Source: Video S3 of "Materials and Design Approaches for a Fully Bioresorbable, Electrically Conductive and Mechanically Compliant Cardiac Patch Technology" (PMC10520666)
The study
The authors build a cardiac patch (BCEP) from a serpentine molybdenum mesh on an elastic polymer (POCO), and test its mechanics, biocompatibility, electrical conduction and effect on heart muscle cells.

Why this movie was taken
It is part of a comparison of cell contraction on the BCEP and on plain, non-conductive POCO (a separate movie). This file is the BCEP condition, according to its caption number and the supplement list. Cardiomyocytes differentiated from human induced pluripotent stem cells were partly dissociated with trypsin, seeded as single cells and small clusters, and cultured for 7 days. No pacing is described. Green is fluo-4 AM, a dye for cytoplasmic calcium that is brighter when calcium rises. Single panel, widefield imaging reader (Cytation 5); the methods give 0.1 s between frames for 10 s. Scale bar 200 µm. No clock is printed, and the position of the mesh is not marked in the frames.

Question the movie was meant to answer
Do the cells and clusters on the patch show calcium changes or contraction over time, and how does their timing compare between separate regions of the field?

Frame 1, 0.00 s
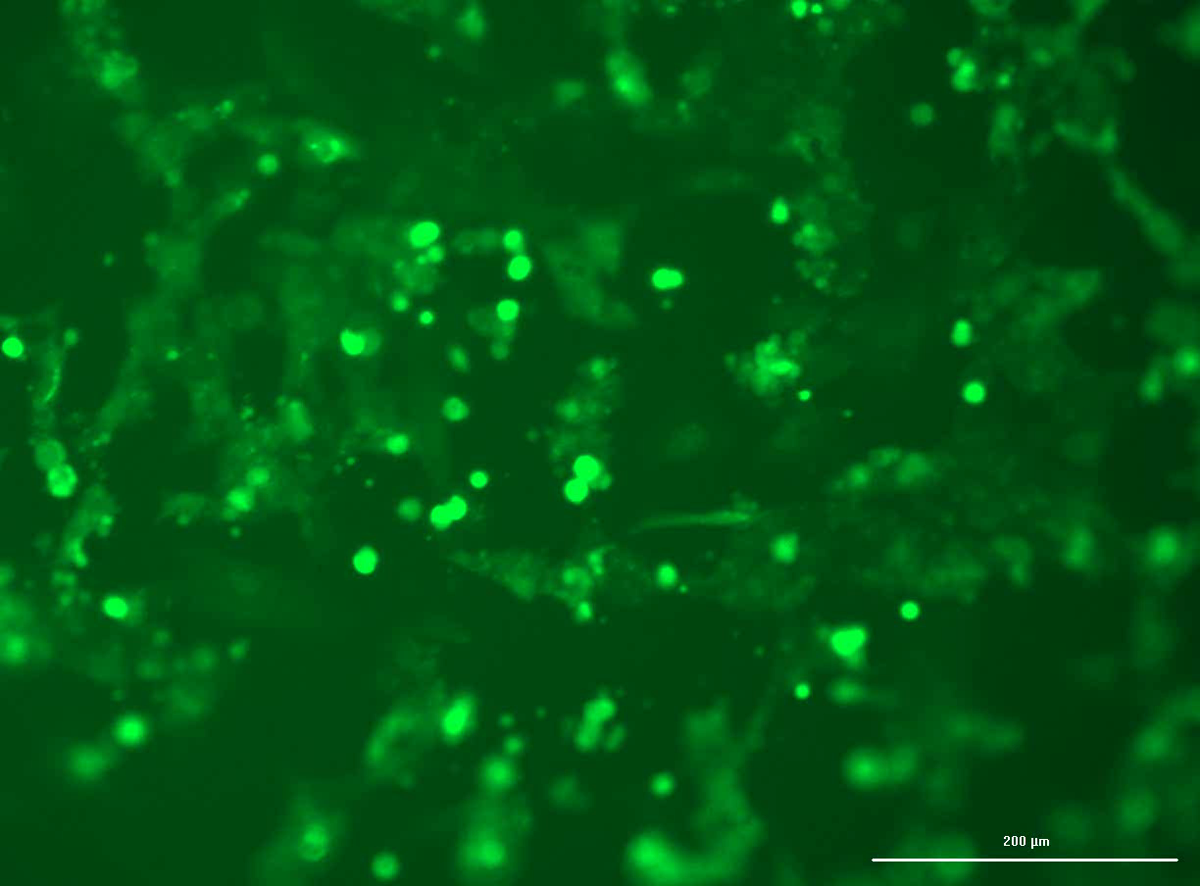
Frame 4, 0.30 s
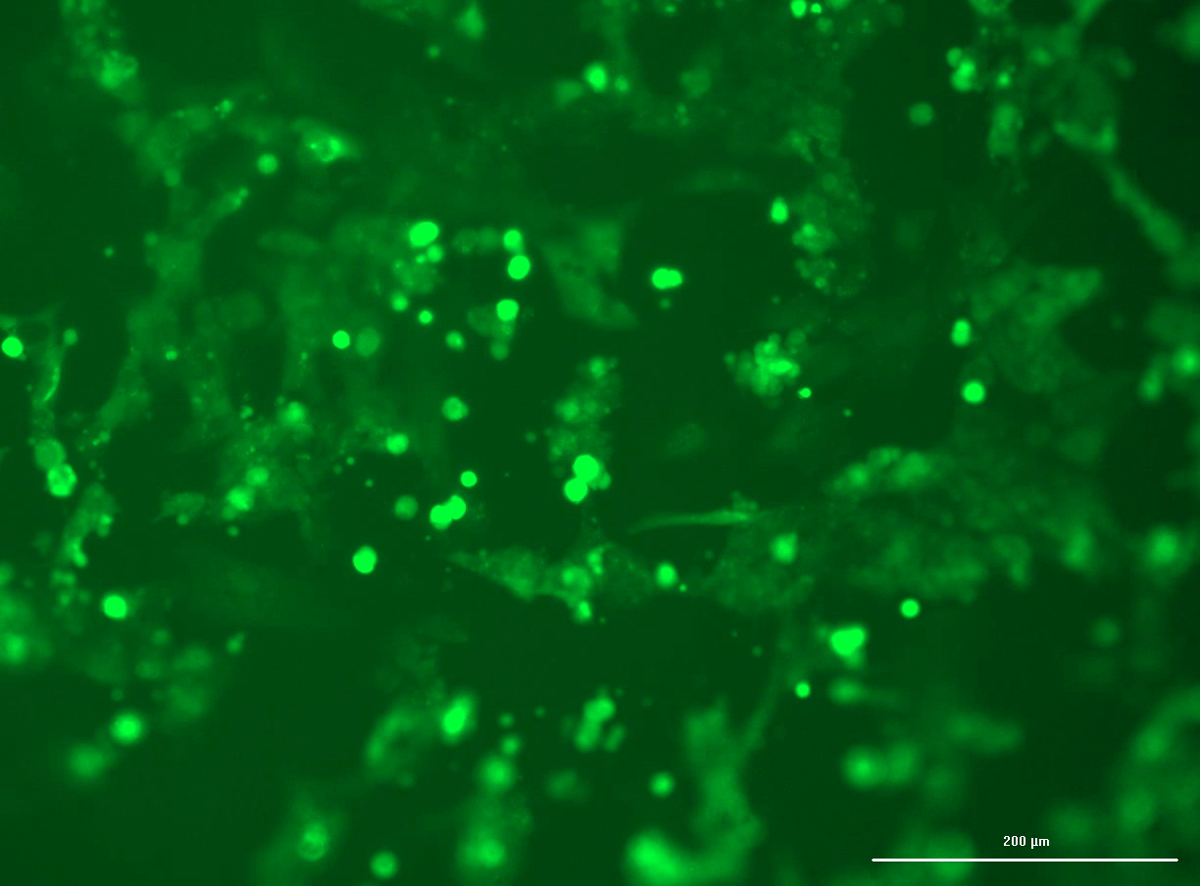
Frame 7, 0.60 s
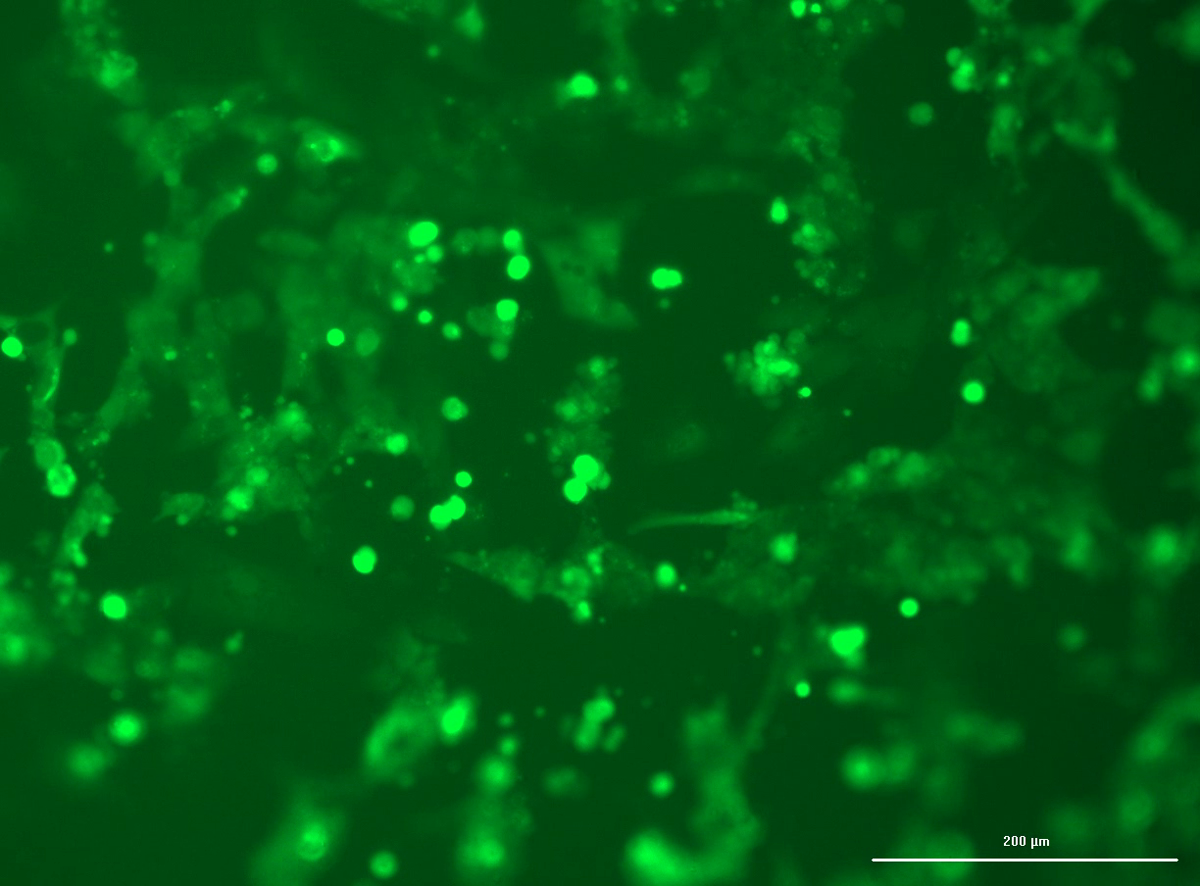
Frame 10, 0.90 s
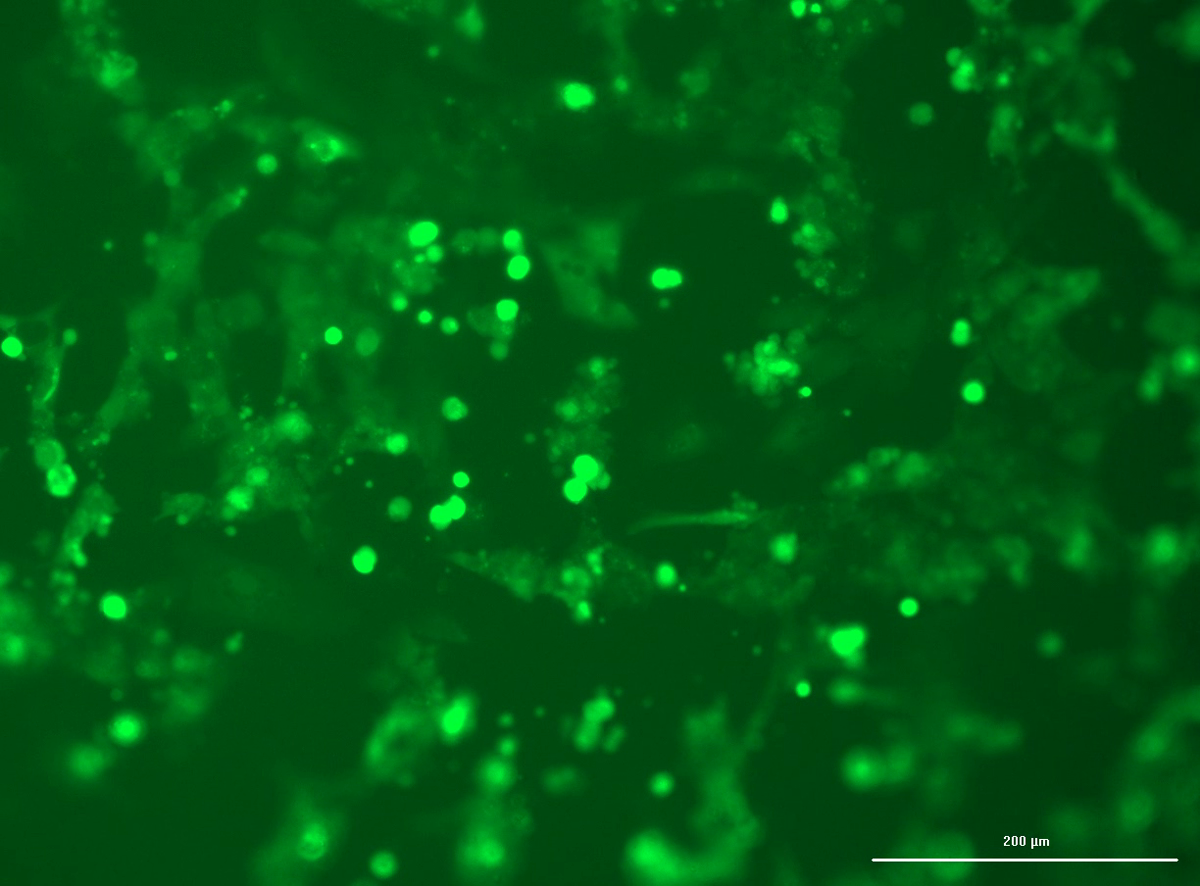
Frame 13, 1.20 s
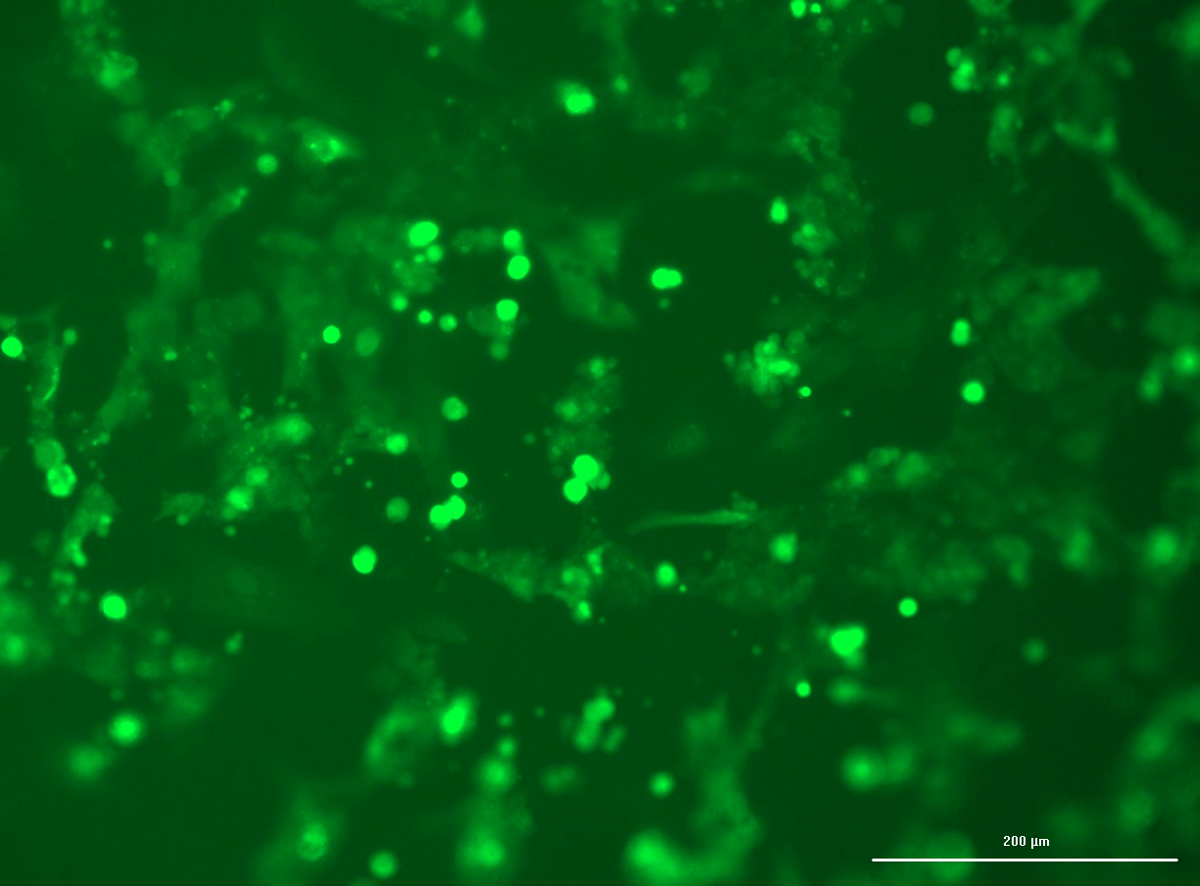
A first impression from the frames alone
The site of conduction failure moves upstream: first only the ring group drops a beat, later the whole left side does. Seen (timings from the notes): at 3.78 s the right network and left sheets fire and only the ring group fails. At 6.08 and 8.35 s the left sheets fail too, so the ring group gets no input. Split by segment, left-to-ring delay is about 0.15, 0.25 and 0.3 s before its drop, then about 0.2 s on later conducted beats. Right-to-left delay stays near 0.1 s up to beat 5, fails without clear progressive lengthening, and is about 0.04 s after each skipped beat. Inference: two weak links in series fail in different ways, one Wenckebach-like and one abrupt. The upstream block then gives the ring link extra rest, so its own failure is hidden. The short first delay hints that a pause may have come just before recording. This resembles multilevel block, within a few hundred micrometres of unpaced iPSC-derived tissue.

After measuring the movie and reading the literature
Heart-cell clusters skip beats in two stages
In one ten-second movie of unpaced heart cells, a steadily beating group leads two others; at first only the last group misses a beat (once), and two beats later both miss every other beat (twice), which looks like ordinary rhythm-dependent block, though its cause was not tested.

The skipped beats are real, in one field over nine beats. A network on the right fires on 9 of 9. Sheets on the left fire on 7, missing 6 and 8. A two-part ring-shaped group at lower left fires on 6, missing 4, 6 and 8. The misses are complete in the ring and leave 3 to 5% of normal in the left, while the right stays strong. The place where the beat stops therefore moves upstream once, 1 of 1 transition.

Why it moves is untested. Voltage imaging, faster frames or pacing would be needed, and none exists.

The left-to-ring delay grows 0.15, 0.24, 0.30 s before the ring's single lone drop and is about 0.20 s after long rests. This is Wenckebach-like and survives added timing jitter. The right-to-left delay varies too little to be classed: 0.07 to 0.12 s before the drop, 0.06 to 0.08 s after skips. The idea of two different failure types is therefore not supported.

One recovery rule at both links agrees with all nine beats: the left fails at 1.060 s or less since its last firing and captures at 1.080 s or more; the ring fails at 0.896 s and captures at 0.906 s. But it was fitted afterwards. With 20 ms jitter it holds in under half of trials for the left, and chance alone would order the intervals this way 1 time in 15 (left) and 1 in 3 (ring). The leader speeds up slightly, from about 1.18 to 1.13 s, and signals also decline, so rate and falling excitability cannot be separated.

Series wiring is inferred. The ring lies 65 µm from right tissue and 79 µm from left. Direct drive from the right breaks a fixed threshold (captured at 0.838 s, failed at 0.871 s), which favours the left as feeder without proving it. Whether upstream block hides the ring's own failure cannot be told.

The condition is probably mislabelled. The movie shows no mesh and matches Fig. 5f, the plain POCO control; its six circles laid on the movie give the Fig. 5h beat counts. The file labelled POCO shows the mesh of Fig. 5g. There all regions follow 9 of 9 beats, with upstrokes spread over 0.08 s or less; here the spread is 0.25 to 0.42 s on the six beats where all groups fire. One field each cannot show that the mesh is the cause.

The paper thus already plots these skips and calls them irregular and asynchronous. What it omits is that left and ring follow a common leader with delay and dropped beats. Intermittent 2:1 following with Wenckebach-like delay is already known in hiPSC tissue, two-level block in patients, and upstream spread of block in a model. This is a small new case of a known kind.

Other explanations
1. Parallel wiring: the right feeds the ring directly; the ring is plain 2:1 from beat 4 and the left separately from beat 6. For: ring is 65 µm from right tissue and 79 µm from left; the ring skips exactly every second beat from 4 on. Against: with the right as driver the ring captured at 0.838 s rest but failed at 0.871 s; a fixed threshold is violated by 33 or 41 ms in the two methods and is restored by 20 ms jitter in only 14 to 16% of trials. A drifting threshold would rescue it. About 30% as to route.
2. Slow loss of excitability from light, dye or cooling rather than cycle length. For: baseline and amplitudes decline, failures are late. Against: capture returns after each pause, so recovery time matters too. Could act together with block; about 30% as a contributor.
3. Calcium-release failure with electrical capture. For: only calcium is recorded and left amplitude falls before its drop and recovers after the pause. Against: delay grows before the ring's drop. About 15%.
4. Independent pacemakers drifting. Against: fixed order and short delays on all 13 captured left and ring beats. Under 5%.
5. Artefact (focus, bleaching, saturation, debris). Against: regional skips while the right stays bright; debris shows as a moving ring. Under 2%.

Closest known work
Nearest opened: PMC12477673 (passages): hiPSC-CM microtissues in rabbit heart follow intermittently at 2:1 to 4:1 by calcium imaging, with Wenckebach-like growing delay in at least one; paced microtissues go 2:1. Differs: graft and host, a single link.
PMC6610482 (passages opened): patterned hiPSC atrial-like sheets show delay, regional block and 2:1. Differs: paced at 5 to 7 Hz, voltage, designed isthmus.
PMC4935945 (passages opened): simulation in which the block point on every second wave shifts towards the source. Differs: model, long cable, fast pacing.
PMC6393571, PMC4722014 (opened): two-level block in patients' ECGs.
PMC11390567 (abstract only): 2:1 block cannot be classed as type I or II.
Left as new: only the setting and order, one ring-only drop followed by two left-plus-ring drops in unpaced hiPSC-CM clusters within one field.

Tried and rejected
Single-beat curve fits gave spurious times on skipped beats and were discarded there. The shared-shape fit reached an unrealistic rise constant; used only as a second timing view. "Right-to-left delay lengthens before its drop" was considered and dropped: not robust to 10 to 20 ms jitter. "One recovery rule is shown" was cut to "consistent with" after the same test. No entry point was resolved within the right network. A lone transient of one bright cell near the bottom at about 6.9 s was not linked to any right beat and is set aside. Ten title-and-abstract searches found no two-link block in unpaced hiPSC-CM clusters, which is weak evidence of absence.

